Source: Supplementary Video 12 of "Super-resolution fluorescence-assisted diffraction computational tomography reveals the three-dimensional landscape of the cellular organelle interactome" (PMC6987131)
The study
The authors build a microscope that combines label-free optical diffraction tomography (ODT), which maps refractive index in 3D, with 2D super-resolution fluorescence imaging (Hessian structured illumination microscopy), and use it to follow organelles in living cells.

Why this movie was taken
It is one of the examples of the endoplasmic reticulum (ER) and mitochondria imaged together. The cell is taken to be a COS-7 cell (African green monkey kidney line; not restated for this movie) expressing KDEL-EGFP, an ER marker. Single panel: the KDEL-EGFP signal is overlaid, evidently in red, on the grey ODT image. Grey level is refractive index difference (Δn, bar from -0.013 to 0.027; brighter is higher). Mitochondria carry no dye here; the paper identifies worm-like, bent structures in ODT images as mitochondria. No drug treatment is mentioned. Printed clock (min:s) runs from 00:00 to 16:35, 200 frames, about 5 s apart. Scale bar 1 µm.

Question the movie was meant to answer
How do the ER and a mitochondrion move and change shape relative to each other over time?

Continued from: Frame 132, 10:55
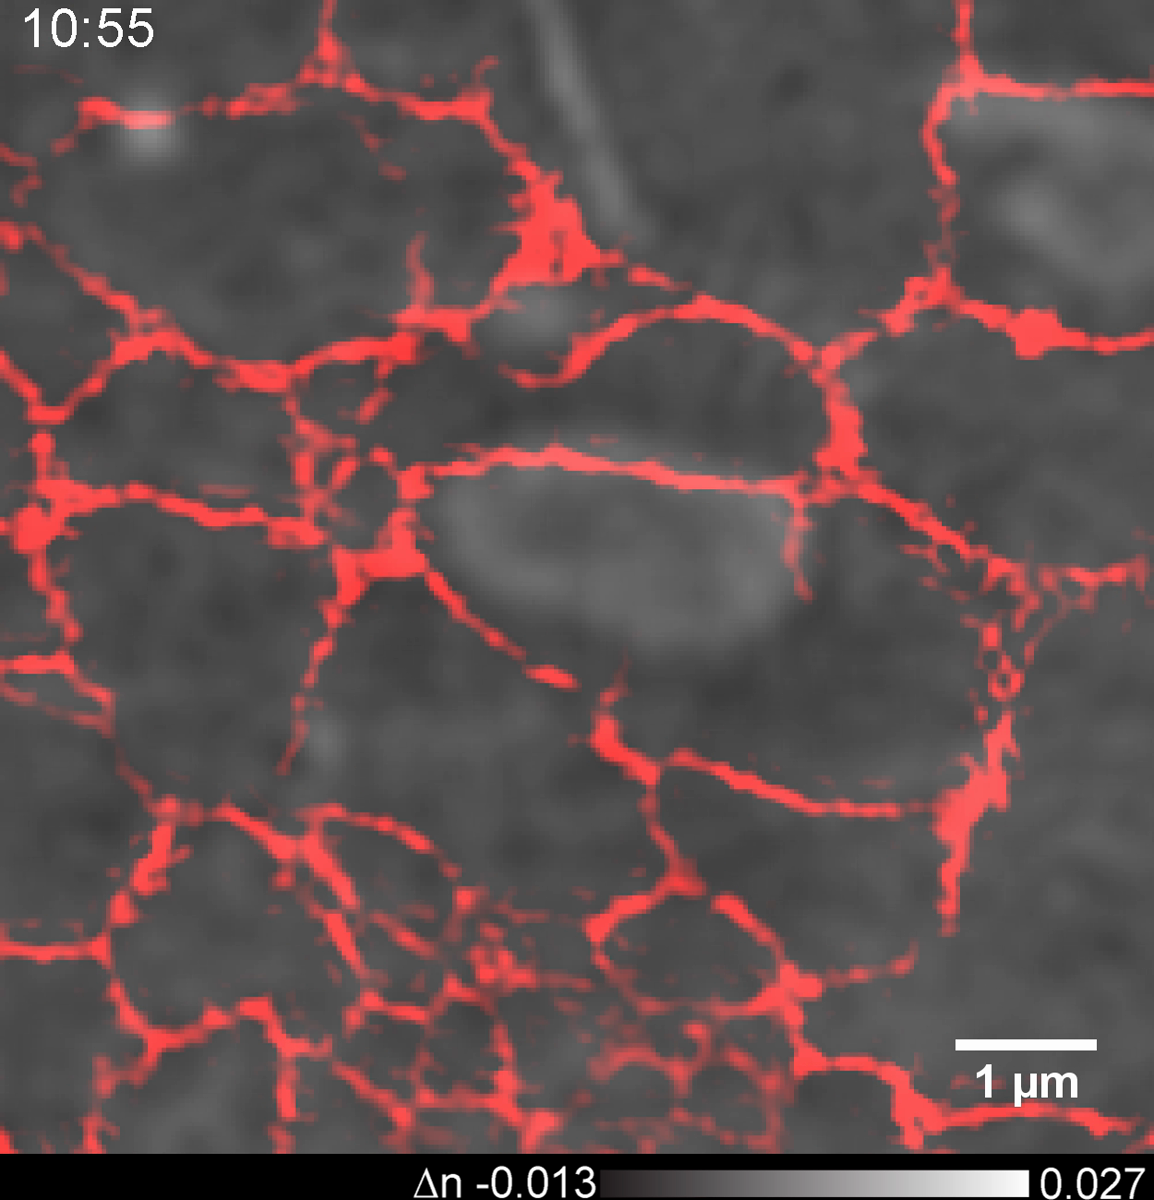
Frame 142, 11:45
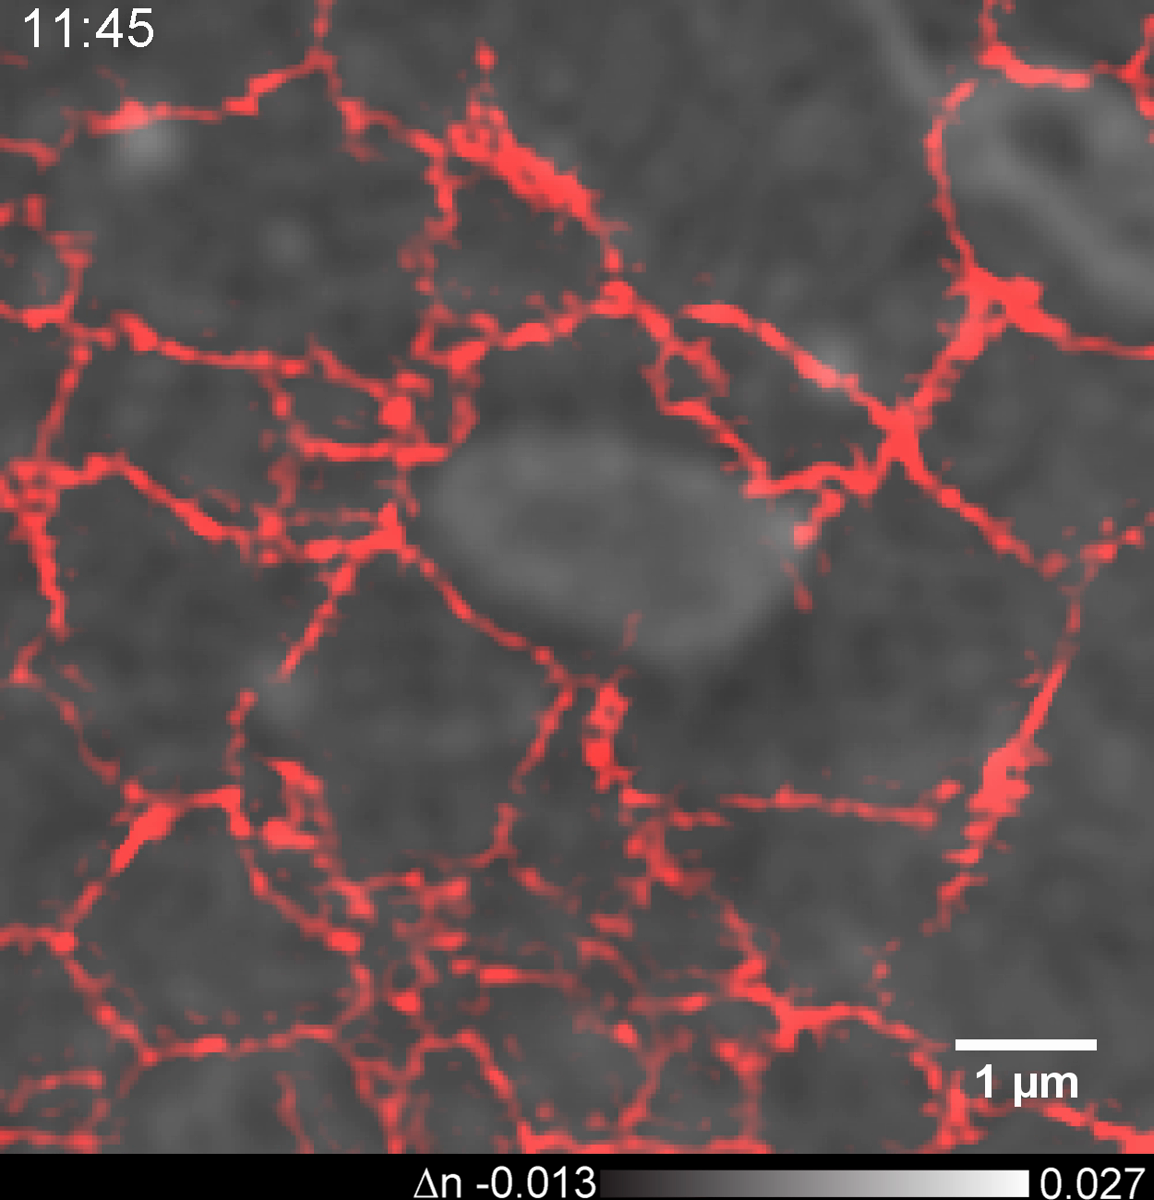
The ER peels off most of the mitochondrion's upper rim by swapping connections. The arched tubule sags towards the tubule lining that rim, touches its middle by 11:20, and by 11:30 the lining has opened there, each half now rising to the upper network. Fusion followed by separation, or a junction sliding and splitting, would produce this exchange. That lining lasted little more than a minute, whereas the ER stub at the right edge, faint in these blurrier ER images, keeps its position. The mitochondrion hardly moves or changes shape, so it evidently does not need the upper lining to hold its oval form.

A second dense body, probably an endosome or lysosome, sits between the arch and the dense ER patch, then travels about 1.5 µm after 11:20. By 11:35 an ER segment caps it, and by 11:45 a tubule runs along its path, suggesting hitchhiking again. The thin strand sweeps the same way and then retreats, perhaps on shifting microtubules.

The neighbouring mitochondrion, already hooked around a pocket of low-index cytosol, brings its limbs together into a ring-like outline by about 11:15. Its low-index core is therefore space enclosed by curling rather than a swollen interior, which makes curling the likelier reading for the first mitochondrion too.

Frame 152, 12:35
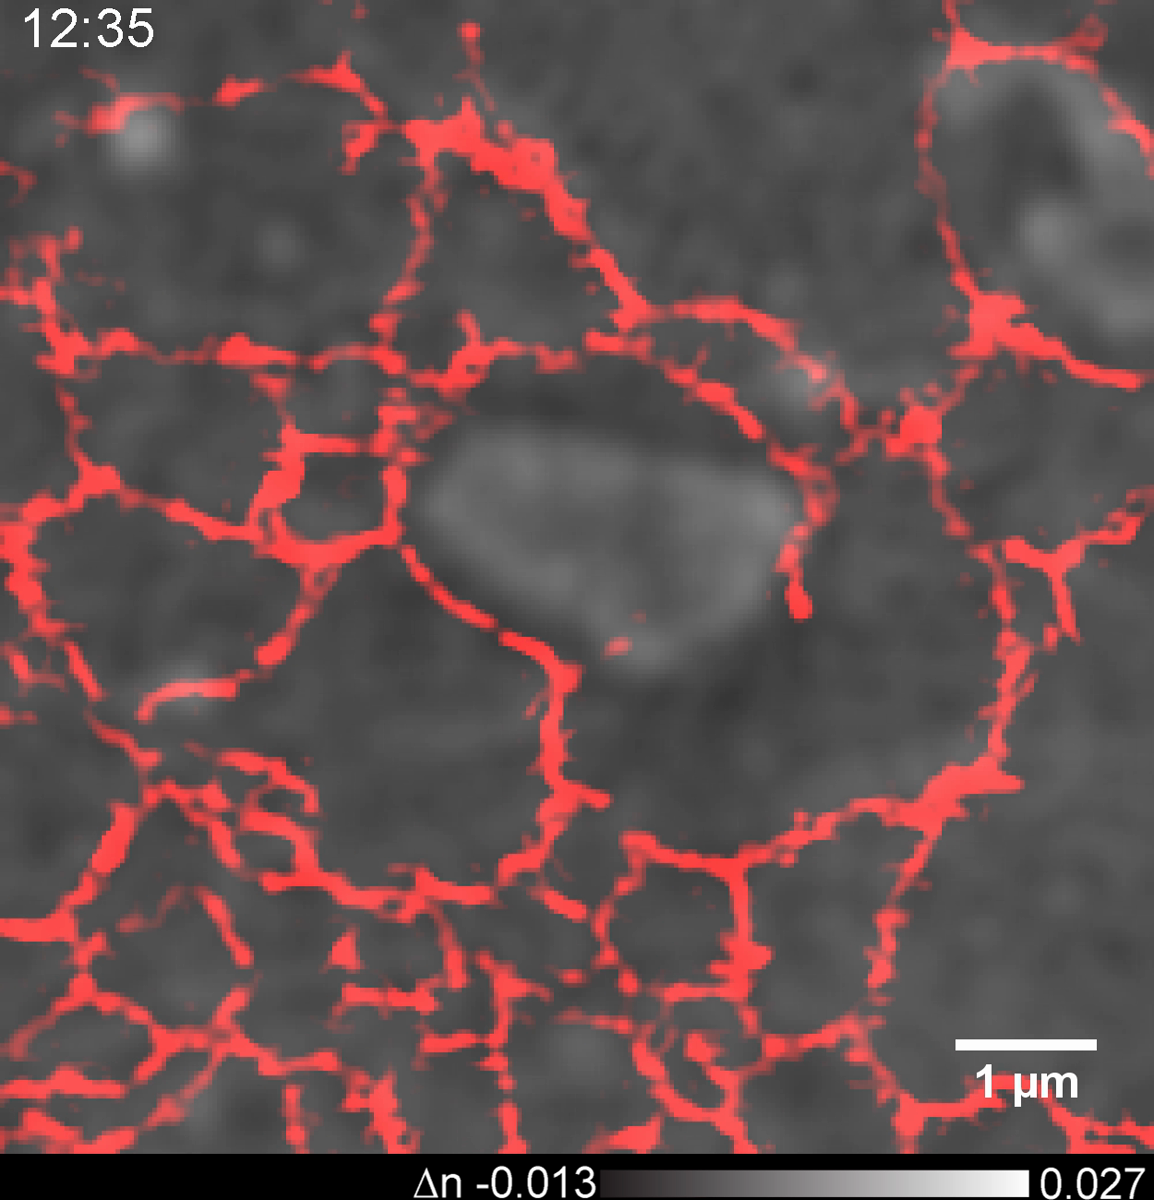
The ER rejoins the mitochondrion's upper lining to the persistent stub. By 12:25 one strand runs from the upper network over the right shoulder to the stub's tip, which has hardly moved since 11:45. This fixed end supports local anchoring, to the mitochondrion or to something immobile beside it such as the plasma membrane or cytoskeleton; some of its thickening comes from sharper ER images after 12:00.

The four-way junction beyond it splits: the arch's end slides off along the connecting strand and curves around the dense body by 12:20. The body slips back about 0.3 µm, so it may be dragging or bending the ER. To the lower left, another tubule leaves its lower connection and by 12:35 ends on a dense body about 0.7 µm away, probably hitchhiking too. Two tubules below the mitochondrion become one, probably by zippering.

The mitochondrion stays put but becomes more wedge-shaped. Its neighbour reshapes more: the low-index core widens and the inner band shortens to a dense knob, suggesting a curling end. The thin strand withdraws from view.

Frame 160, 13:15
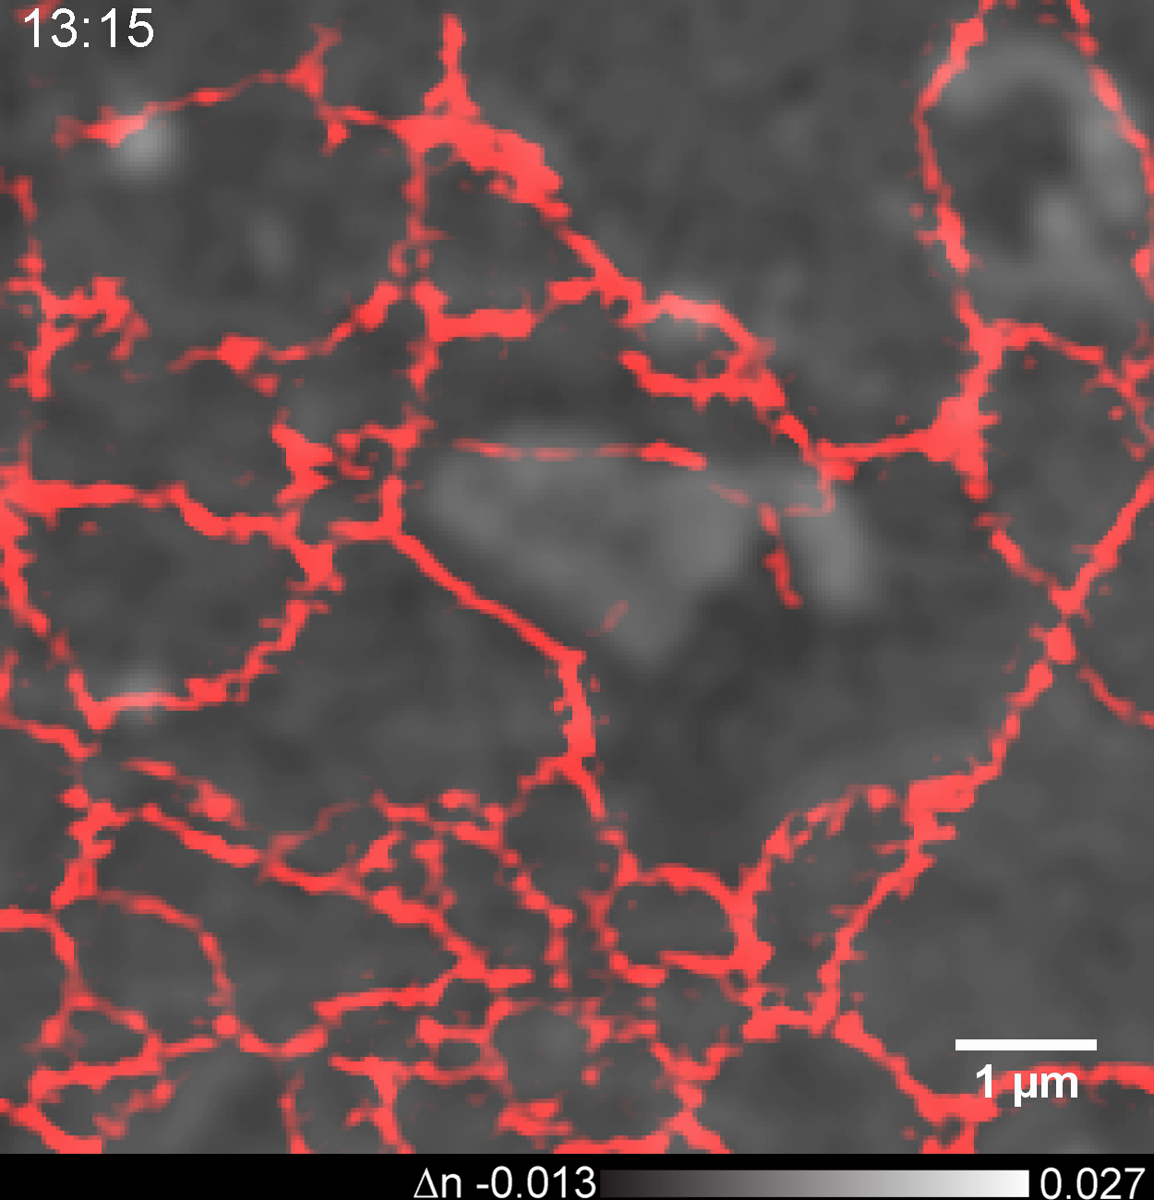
The folded mitochondrion pushes an arm around the ER stub. Its upper right corner bulges at 12:45, and within 5 s a knob lies about 0.6 µm further out. A narrow neck of raised refractive index already joins it to the body beneath the ER, so it is an outgrowth or unfolding limb rather than a separate fragment fusing. It elongates and by 13:10 forms a hook over the stub. Meanwhile the body's lower right side recedes, as if folded length were being fed into the arm. The abrupt start suits motor pulling; tilting into focus could contribute.

The stub's tip lies in the notch between arm and body, a place where ER could mark division, yet the neck stays continuous. The tip stays within about 0.1 µm while both the arm and its own upper connection move around it. The right-shoulder lining is lost by 12:40, but a thin strand again crosses the upper rim between 13:00 and 13:10, then breaks up by 13:15.

The dense body shuttles nearly 1 µm back and forth along a small ER loop, which reshapes around it, consistent with continuing attachment. The neighbouring mitochondrion's inner knob lengthens back into a band.

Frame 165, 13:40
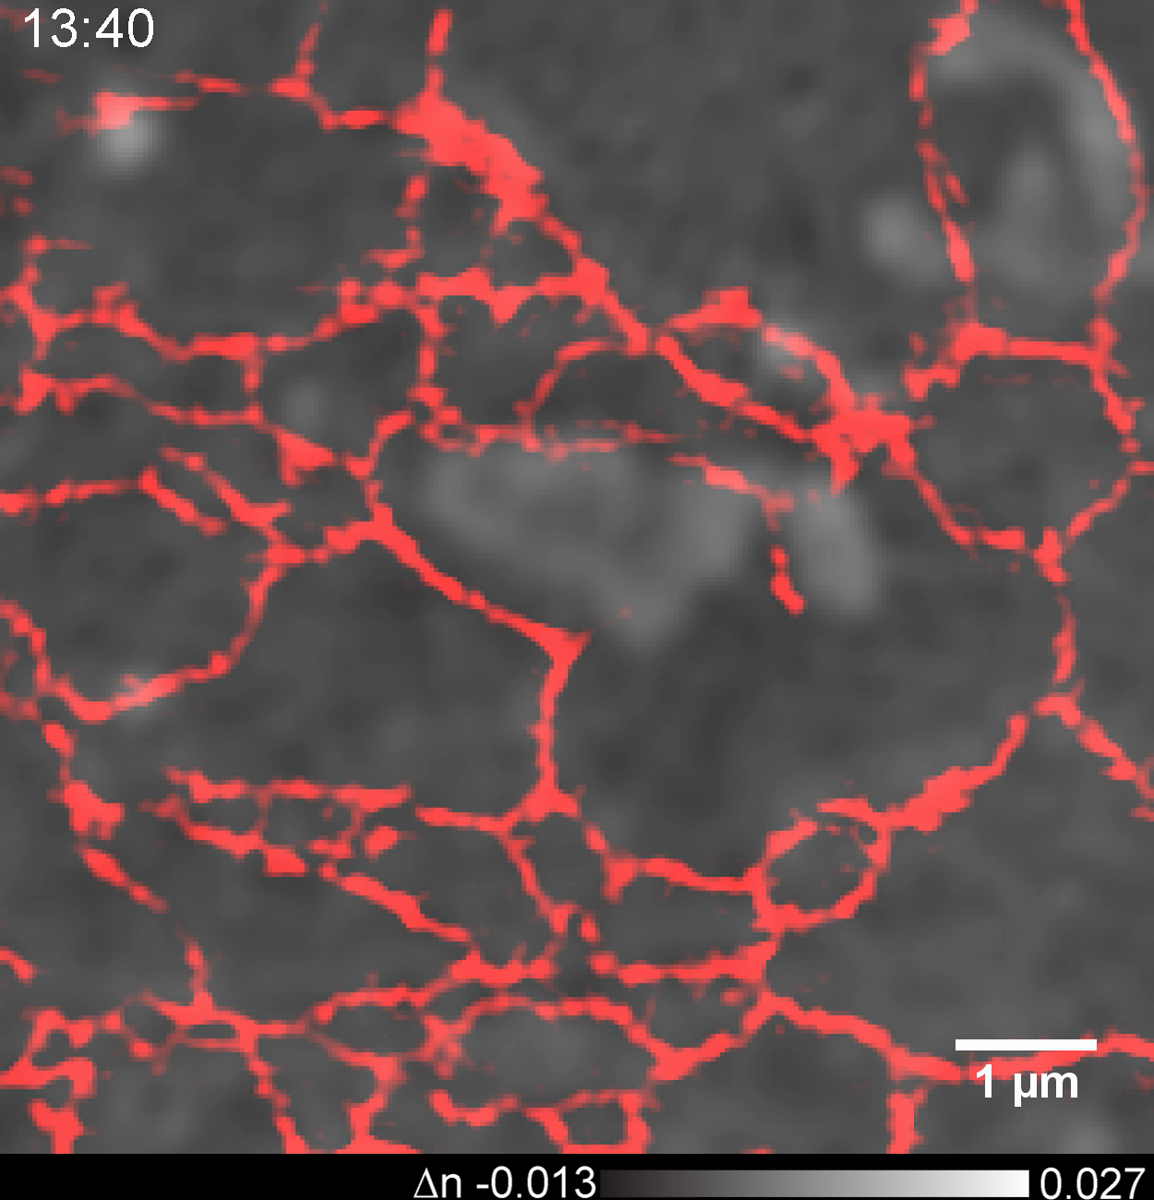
The ER swaps neighbours around a steady mitochondrion. At 13:25 the four-way junction to its right resolves into two three-way junctions, which separate along a thin tubule about 1 µm long by 13:30. Such splitting lowers tension in other ER networks. The dense ER patch meanwhile slides about 0.7 µm along its link and merges with the junction above the mitochondrial arm. The dense body, still held in its ER loop, moves about as far towards it, so a shared pull is possible.

The mitochondrial arm and the stub tip hardly move, so whatever anchors the stub survives this rewiring. ER crosses the bridge between arm and body, a plausible division site, but the raised refractive index runs on beneath the ER throughout, so arm and body remain joined.

Upper lining rejoins the network at the left by 13:40, and a new tubule descends onto it. Lower down, one polygon closes and shrinks into a ring. The neighbouring mitochondrion puts out an arm of its own: a strand reaches outward from its curl by 13:25 and carries a rounded, dense tip by 13:35, still joined to the parent.

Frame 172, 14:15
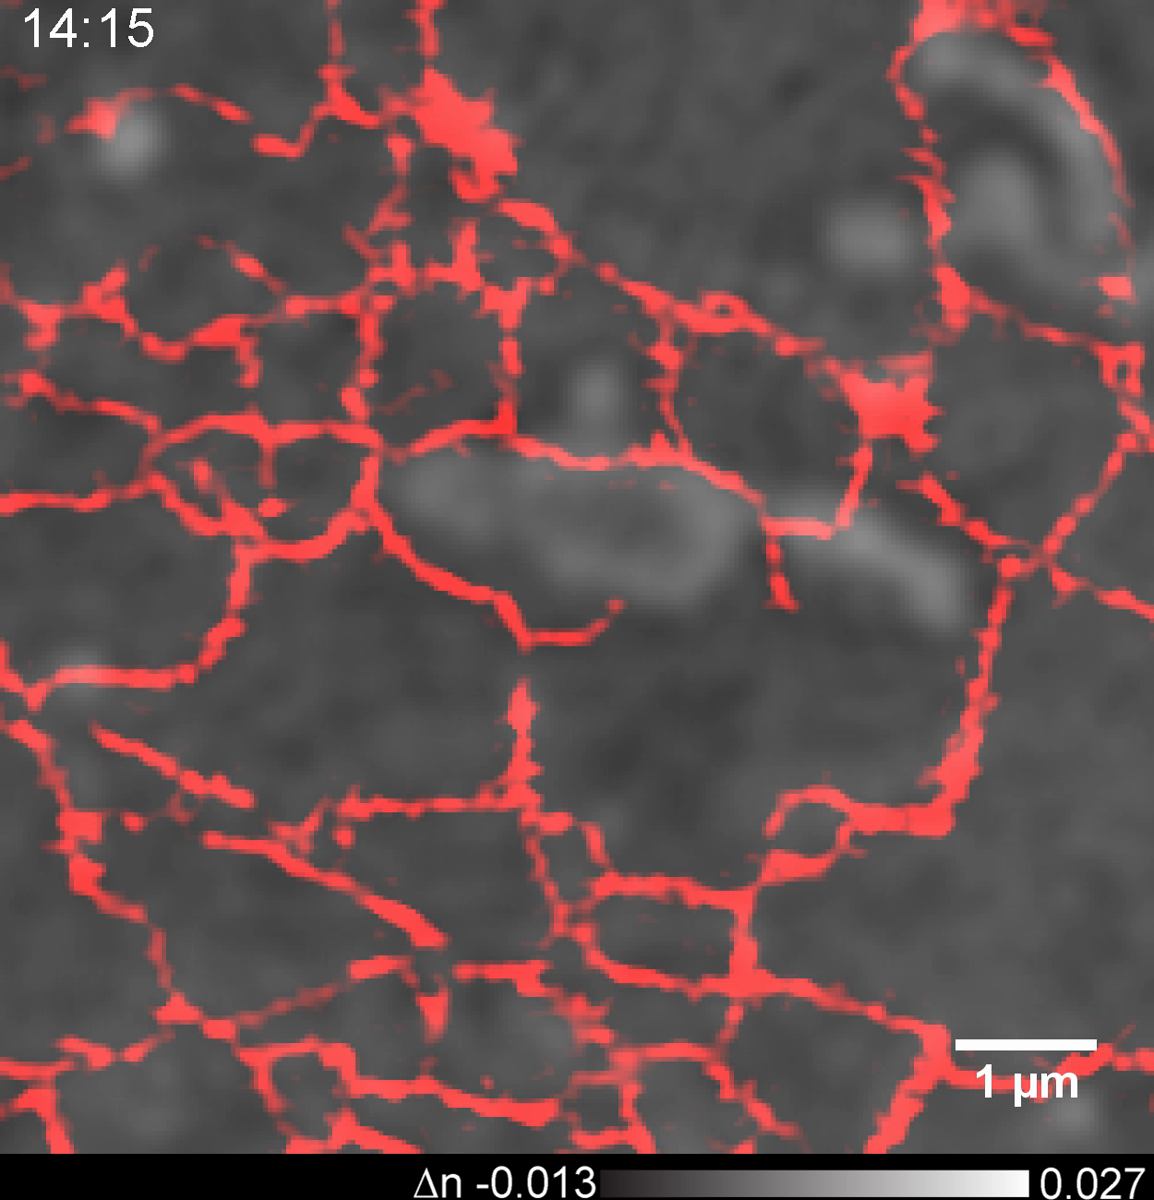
The folded mitochondrion stretches out again, mainly through its arm. From 13:50 the arm swings outward and its tip advances about 0.7 µm, while the body's lower bulge flattens, its left end draws out into a small lobe, and the centre opens into a clear ring around a low-index core. The span grows from roughly 3.2 to 4 µm, as motor pulling or unfolding would produce. The stub's tip hardly moves as the arm swings past, and by 14:00 it lies about a quarter of a µm below the mitochondrion's edge, so whatever fixes it is probably not this mitochondrion. ER also crosses the neck as the parts are drawn out, a plausible division site; the neck thins but the refractive-index signal stays continuous.

The ER knits into a frame here: by 14:00 the stub's base connects to the dense junction on its right, and by 14:15 a continuous tubule lines the upper rim. Below, the vertical tubule breaks, leaving a hook reaching the lower rim. At the far right, two junctions merge as their connecting tubule shortens.

The dense body moves about 1 µm by 14:00, then turns towards the mitochondrion. ER caps it at 14:10 but not at 14:15, so its ER attachment probably is not permanent.

